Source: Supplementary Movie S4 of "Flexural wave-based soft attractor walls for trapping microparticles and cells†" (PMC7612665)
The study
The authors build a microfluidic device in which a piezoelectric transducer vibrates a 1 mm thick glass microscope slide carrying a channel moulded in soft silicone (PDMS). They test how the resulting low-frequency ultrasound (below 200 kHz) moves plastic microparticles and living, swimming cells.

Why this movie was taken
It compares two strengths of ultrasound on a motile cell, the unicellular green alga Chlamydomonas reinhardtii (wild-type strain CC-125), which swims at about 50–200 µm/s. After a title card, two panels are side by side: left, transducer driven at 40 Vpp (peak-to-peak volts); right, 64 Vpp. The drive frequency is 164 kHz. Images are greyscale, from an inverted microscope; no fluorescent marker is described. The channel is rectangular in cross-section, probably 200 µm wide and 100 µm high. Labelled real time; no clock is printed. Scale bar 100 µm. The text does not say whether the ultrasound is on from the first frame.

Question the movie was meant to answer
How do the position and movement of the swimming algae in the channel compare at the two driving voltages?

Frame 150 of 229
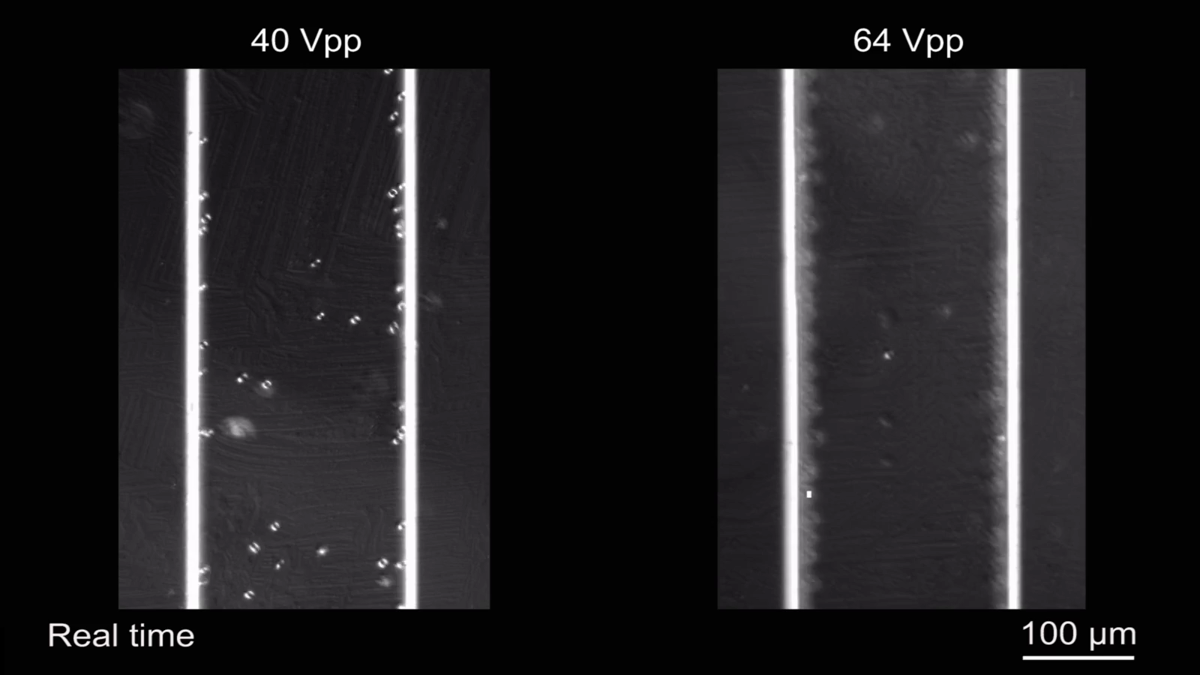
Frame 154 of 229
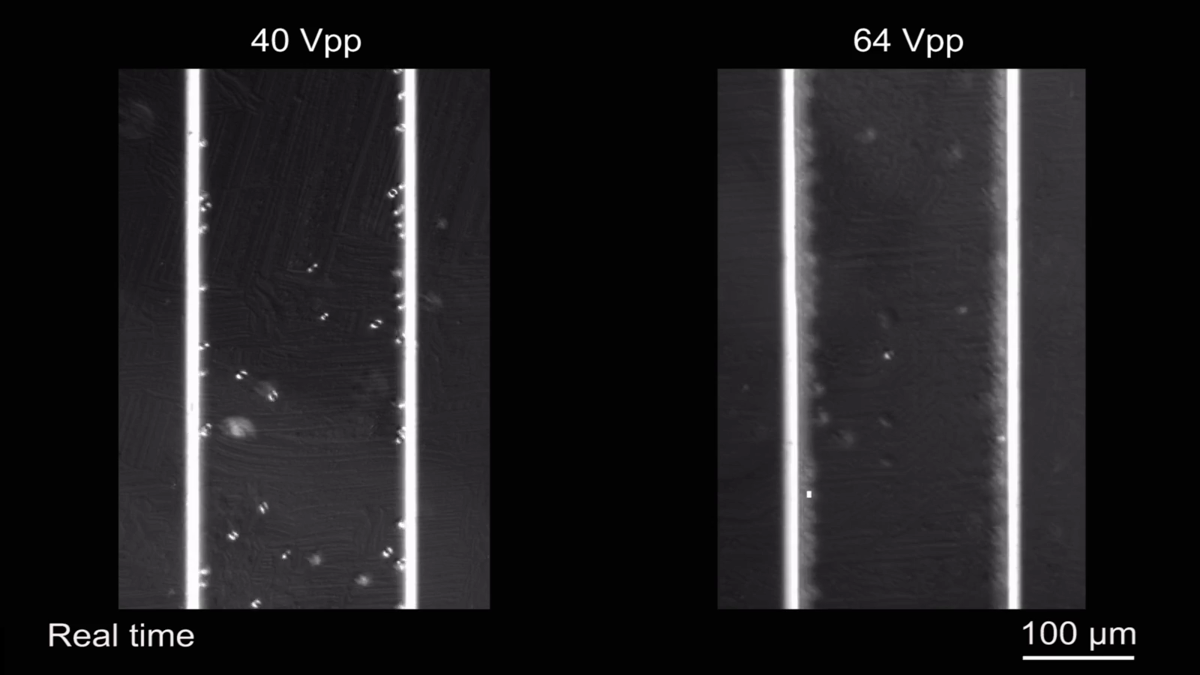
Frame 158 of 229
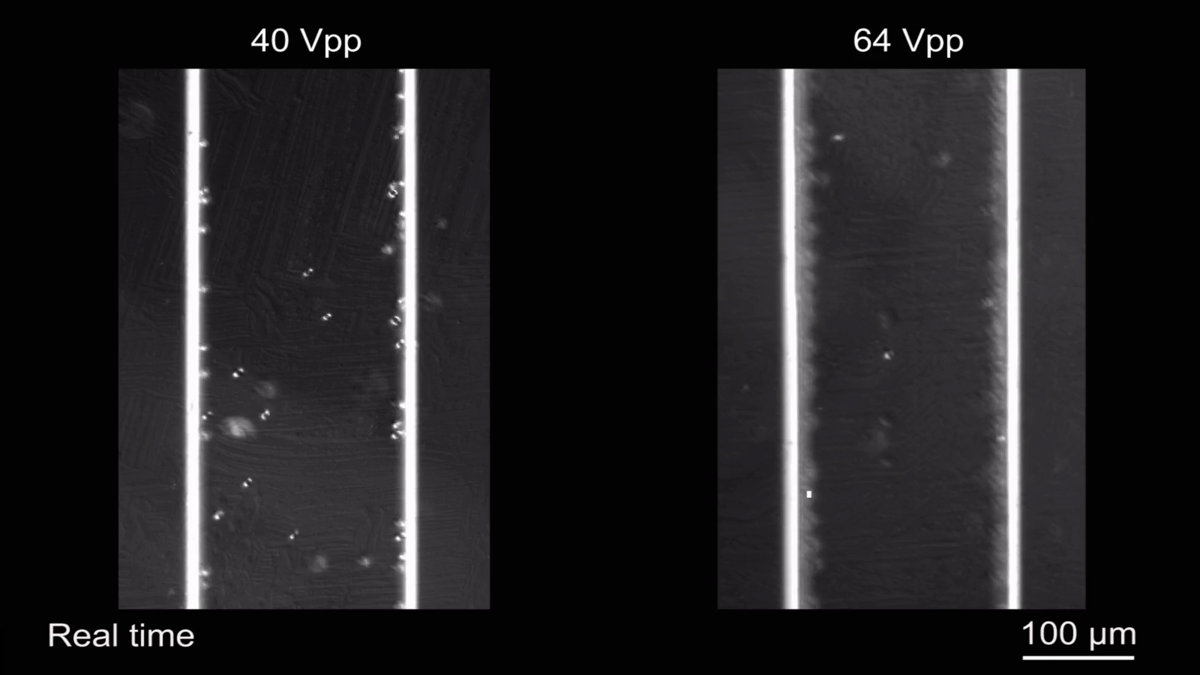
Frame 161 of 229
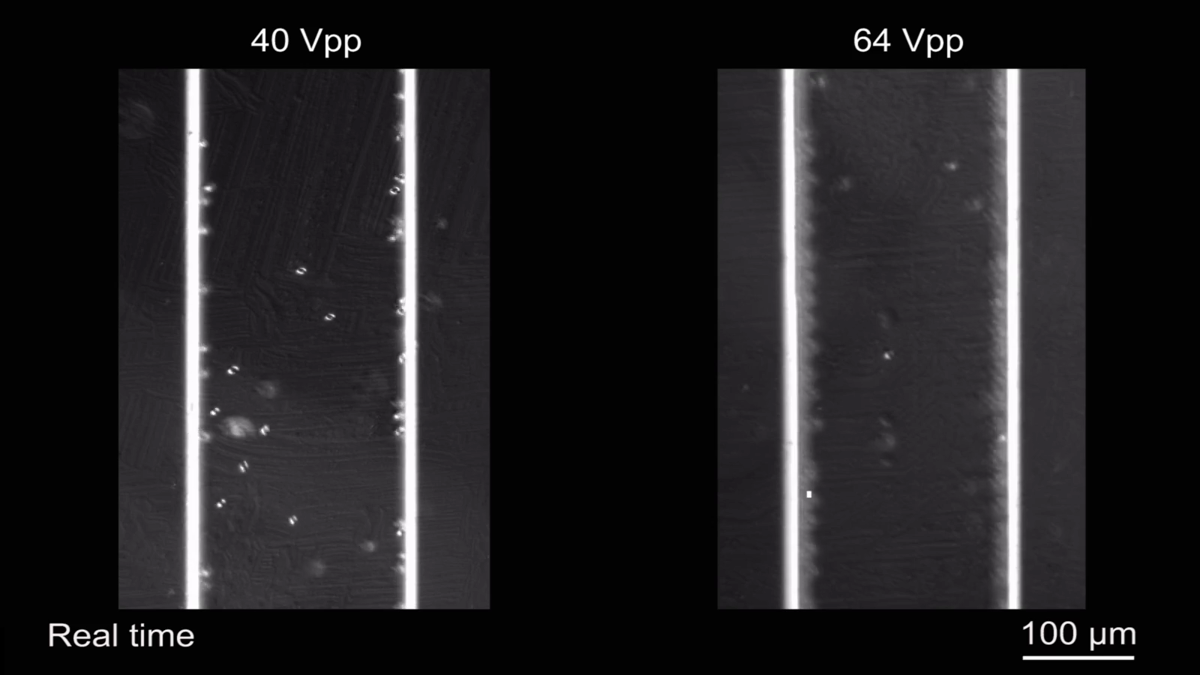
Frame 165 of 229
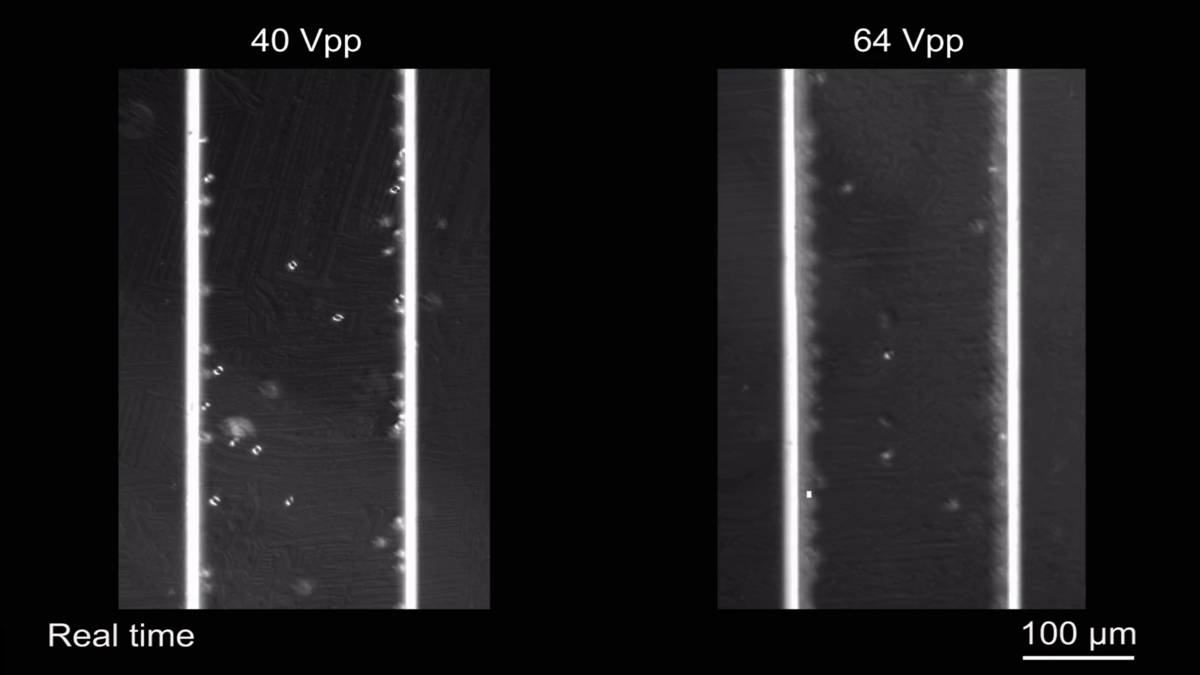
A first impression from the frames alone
Two-phase excursions: shared lengthwise drift while blurred, then a nearly pure crosswise return once sharp. Seen: re-reading the 64 Vpp tracks across the contact sheets, free algae on both sides shift along the channel in the same direction (toward the lower end) while blurred. Examples are about 150-161, 171-175 and especially 196-202, when roughly four cells near opposite walls shift together by about 10-25 µm. Once sharp (about 161-165, 168-171, 176-183, 205-215), they run to the wall with only a few µm of lengthwise change. Known: an alga with freely chosen heading, swimming at several µm per frame, should accumulate lengthwise displacement over ten frames. Inference: 64 Vpp cells may be carried largely passively, or swim vertically or aligned, through depth-dependent flow: slow axial drift at the blurred depth and crosswise transport at the sharp depth. This weakens the notes' reading that escapes are simply swimming, and it is not pointed out there. Positions were read by eye to about 2-4 µm.

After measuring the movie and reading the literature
Free algae share pulses of lengthwise motion
In the one stronger-ultrasound clip measured here, free algae across the channel jerk lengthwise together and partly back again, as if carried by the fluid, and this is not clearly confined to the moments when they are out of focus.

Algae held at the channel walls by ultrasound sometimes come away and are driven back. The first reader saw these cells drift together along the channel while blurred, then run straight to the wall once sharp.

The sharp division between phases did not hold up. In segments with both phases, blurred drift was more downward in 6 of 8 (p=0.11). Pooled segments favour it more strongly (12 of 15 blurred segments downward; p=0.010), but they share frames and are not independent. Sharp cells respond with a slope not distinguishable from blurred ones, yet match their direction in only 9 of 14 strongly moving frames. Weaker axial flow at the sharp depth is therefore neither shown nor excluded. Returns look straight partly because they are brief and fast.

The shared motion itself is real in this clip. All 16 testable segments correlate with the other cells, the same-frame correlation is 0.57 against a largest null of 0.28, and crosswise velocity shows none. Agreement does not fall with distance or across the channel, and the background is still. Every cell agrees in direction in 18 of 40 frames, against at most 13 by chance, so it is not universal. It comes as irregular pulses that reverse, not steady drift. Bulk flow is the natural inference; no tracer proves it. The wall layers are poor support: in narrow strips the left moves no more than a control strip, the right slightly.

The crosswise excursion is a loop: dim inward, bright outward in 9 of 9 segments, and in S3 in 10 of 11 with ultrasound on against 26 of 49 off. Half the segments exceed 200 µm/s outward. Radiation force with the authors' simulated rolls (Fig. 3b) fits; depth and the share of swimming are untested.

Repeats are few. S3 with ultrasound on shows weaker sharing (21 of 23 tracks positive); off, it is not detected. Nor is it at 40 Vpp, where pulses of the 64 Vpp size would have been seen but quarter-size ones missed. S1 beads show slow drift then stillness and are no repeat. Accidental flow through the tubing of Fig. 1a is likelier than ultrasound-driven pulsing.

Fig. 6b already draws blurred stretches and straight returns; no synchronous axial motion was found in the text, the figures viewed or the supplement text. It is mainly a caution: lengthwise displacement at 64 Vpp should not be read as swimming without tracers, killed cells and logged drive and inlet pressure.

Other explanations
Independent swimming only: fails the shared component (ICC 0.57 vs null max 0.28; 16 of 16 positive). About 5% as the whole account; it may explain much of the frames without agreement.
Stage drift, repeated frames or timing: fails before frame 226 (still background, no crosswise synchrony). About 3%. Frame steps 225-226 are suspect (brightness step, debris shift 0.1-0.2 px) and were excluded from the trimmed tests.
Depth-layered axial flow (first reader): drift trend agrees in 6 of 8 segments, p=0.11; slopes overlap; sign agreement 9 of 14 would fit weaker flow at the sharp depth. Neither shown nor excluded, about 30%.
Shared taxis: predicts steady one-way motion, not frame-scale reversals. About 3%.
Ultrasound-driven axial pulsing vs accidental tubing or inlet flow: seen in both 64 Vpp on-clips, not detected off or at 40 Vpp; but two clips, possibly one session. Fig. 1a shows open inlet and outlet tubing. Accidental flow favoured, about 80:20.

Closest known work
Nearest, PMC7612665 (source, opened): Fig. 6b has the same dashed-then-straight tracks; Fig. 3b has cross-sectional rolls. Left as new: only the synchronous, reversing lengthwise motion.
PMC7143328 (opened at passages): PDMS-covered channel where streaming gains over radiation force as particles shrink; MHz, passive beads, no axial pulses in those passages.
PMC4792924 (opened at passages): swimming Janus particles in an acoustic trap, no streaming detected at low voltage; no shared flow in those passages.
PMC7618173, PMC7089686: search openings only.

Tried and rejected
Withdrawn after rechecking: S1 beads as a passive repeat (drift then stillness); wall layers as strong support (narrow strips much smaller, left at control level); blurred-versus-sharp drift as established (paired p=0.11). Rejected: stage drift, timing artefact, one dominant cell, neighbour interaction, link to brightness (Spearman 0.13, p=0.34), insensitivity as the cause of the 40 Vpp and off negatives at full pulse size (quarter-size pulses would be missed at 40 Vpp). First tracker broke fast returns and mixed in wall noise; replaced. Literature searches gave no report of shared axial pulses of swimming algae.

